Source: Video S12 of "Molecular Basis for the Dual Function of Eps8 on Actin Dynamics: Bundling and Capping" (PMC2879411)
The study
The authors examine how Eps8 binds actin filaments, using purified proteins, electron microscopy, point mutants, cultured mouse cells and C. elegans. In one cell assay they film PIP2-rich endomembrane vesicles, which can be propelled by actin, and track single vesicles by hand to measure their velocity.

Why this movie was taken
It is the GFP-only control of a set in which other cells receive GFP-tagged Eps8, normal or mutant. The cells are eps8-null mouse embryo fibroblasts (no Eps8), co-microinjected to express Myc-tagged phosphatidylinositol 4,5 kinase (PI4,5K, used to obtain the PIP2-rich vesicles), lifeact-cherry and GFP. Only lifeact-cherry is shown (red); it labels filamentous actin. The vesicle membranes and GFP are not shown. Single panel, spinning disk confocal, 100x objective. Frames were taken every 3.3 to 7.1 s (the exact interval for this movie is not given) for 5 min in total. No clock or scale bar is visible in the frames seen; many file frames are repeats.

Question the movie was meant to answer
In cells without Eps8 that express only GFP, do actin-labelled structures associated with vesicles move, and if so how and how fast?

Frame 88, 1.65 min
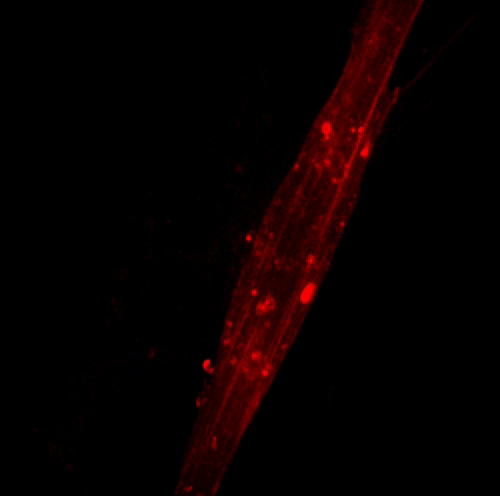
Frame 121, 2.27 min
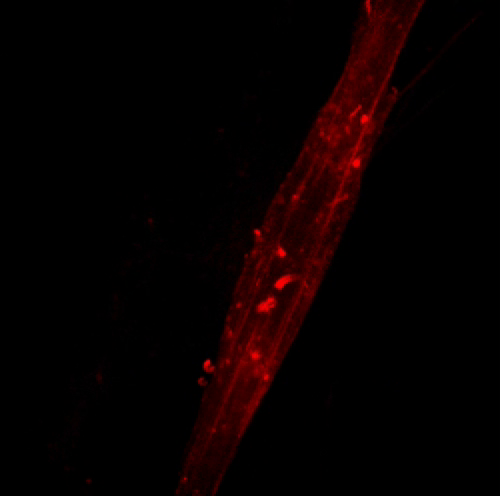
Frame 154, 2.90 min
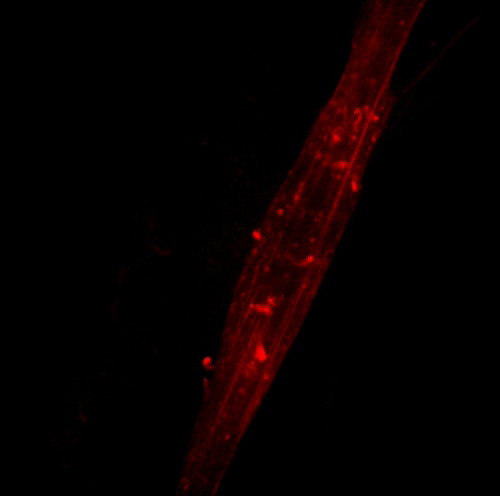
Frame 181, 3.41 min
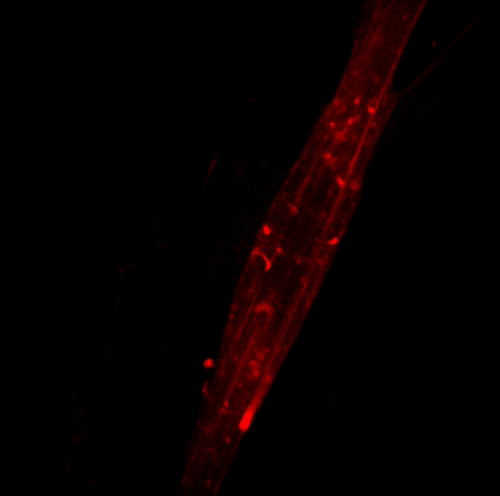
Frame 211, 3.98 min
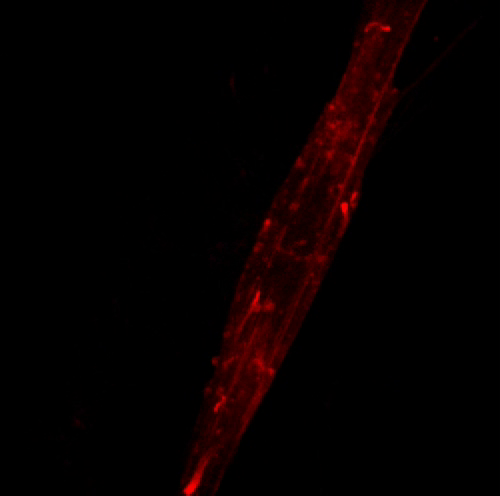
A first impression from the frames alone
A thin transverse actin line persists for minutes and may be reused as a comet path. The notes describe only lengthwise cables and short-lived tails. A faint line crossing the cell is visible at 1.14 and 1.27 min, again along the mid-cell comet at 2.56-2.99 min, and in nearly the same place at 3.56-5.00 min. Elsewhere crosswise tails disappear within tens of seconds, so an ordinary tail is a poor explanation. The first comet's final turn inward from the punctum at 0.28 min points along the same direction, and the mid-cell comet at 2.42-2.90 min travels close to it. It may be a transverse fibre, an actin rim or fold at the edge of the nucleus, or a comet tail that became bundled and stabilised. A stabilised tail in a cell lacking the bundler and capper Eps8 would be unexpected.

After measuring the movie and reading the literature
A lasting actin line crosses one cell
In one mouse fibroblast lacking Eps8, a thin actin line across mid-cell lasts for minutes while two measured actin comet tails faded in under half a minute; two comets ran along it, but a test for preferred use by comets came out negative.

Two tests weigh against the stronger reading. First, once the single large comet is set aside, moving actin is no commoner on the line than in parallel bands: 21% of images against 3-21%. Second, the line is not securely present before the first comet that runs along it, at frames 55-70. So comet guidance, and existence before all comets, are not shown.

What is secure concerns one cell. Fibroblasts given excess PI4,5K carry vesicles driven by actin comets. Two crosswise tails followed after their vesicles moved on faded in about 14-27 s; a third gave no usable curve. A faint crosswise line behaves differently. It drifts smoothly by about 3 px per minute and is detected in 97% of images after frame 61, against 1-9% at null positions. Requiring signal in all three thirds of its width, it is above every null at 1.7-2.1, 3.05-3.5 and 4.6-5.0 min. It therefore precedes the large comet of 2.2-3.0 min and outlasts it. It is not that comet's tail, nor a set of unrelated tails.

Two comets clearly travel along it: a small one leftward (frames 55-70) and the large one rightward (frames 118-160). A third short segment is only probable, and another comet merely crosses its end. "May be reused" is literally true for two events. Preference is unproven.

The line separates two dark patches. I infer, without a nuclear label, that these are nuclear, and that the line is a dorsal cable, or actin in a groove or cleft. Moving dorsal actin cables over fibroblast nuclei are established, and the relative Eps8L2 supports their number and thickness. A comet-derived line remains possible, about 20%: the line appears around the first traversal and about doubles in contrast after the second. A focus change could do the same. No effect of lacking Eps8 can be claimed, since there is one GFP-only movie.

None of four other cell movies gives an equal ridge, but S9 and S13 come close enough that absence is weakly shown. The paper's figure for this assay, S7, plots propulsion rates; S8, 7 and S5 show other experiments, and none of the text read mentions such a line. Text S1 was unavailable.

Verdict: a real, probably ordinary perinuclear actin line, with two comet traversals as a weak lead. Deciding it needs a nuclear and membrane label, a z-stack, and many comets in several cells scored against matched bands.

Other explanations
1. Stabilised or reinforced comet tail (about 20%). For: the line becomes visible with the leftward comet of frames 55-70 and strengthens after the second; the first comet's tail at frames 13-19 points the same way. Against: two measured tails vanish in 14-27 s, whereas contrast does not fall over 1.14-2.33 min (medians 0.29, 0.31, 0.27). Untested: photobleaching, bundler staining.
2. Other fold, cell margin or membrane edge (about 8%). Line reaches near both margins in some frames. Untested without a membrane label.
3. Several unrelated tails (about 5%). Against: smooth drift, 97% presence, full width in quiet windows.
4. Artefact (about 2%). Against: it drifts and bends; null positions are near zero.
Separate question, whether the line guides comets: chance or shared geometry about 85%, guidance about 15%. For guidance: 2 clear traversals in opposite directions, one over the visible length. Against: the occupancy test is negative once the main comet is removed, and comets cross the dark zones elsewhere.

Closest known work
Nearest opened: PMC8043254. Dorsal actin cables over fibroblast nuclei move with retrograde flow and form TAN lines; depleting Eps8L2 reduces their number and thickness. Same: moving actin lines over the nucleus, Eps8-family setting. Differs: LPA-stimulated wound-edge cells, Eps8L2 not Eps8, no PIP2 comets. Left as new: two comet traversals of such a line in one cell, with guidance unproven.
PMC9120458 (opened): dorsal cables move nuclei, ventral fibres are immobile; no comets.
PMC8076160 (opened): caveolin-1 vesicles slide along actin filaments and flow with transverse arcs; not comet propulsion.
PMC3236215 (opened): dynamin2, microtubules and comet length and speed; nothing on track reuse in the passages read.
Abstracts only: PMC5730574, PMC3344930, PMC5974301 (perinuclear actin cap).

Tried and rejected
Changed on checking: I had called the line pre-existing to all comets and favoured guidance. The matched occupancy test and the full-width early test do not support those. My first report also compared a main-comet-excluded line value with full-movie values of other bands; a check makes the matched comparison. Registration was inconsistent, so cell drift was not subtracted. Pixel size could not be established, so speeds are in pixels. A first ridge search was dominated by lengthwise cables and was replaced by one limited to crosswise angles in S12, S9 and S10, with the S12 line as positive control. Tail B was not usable as a decay control.

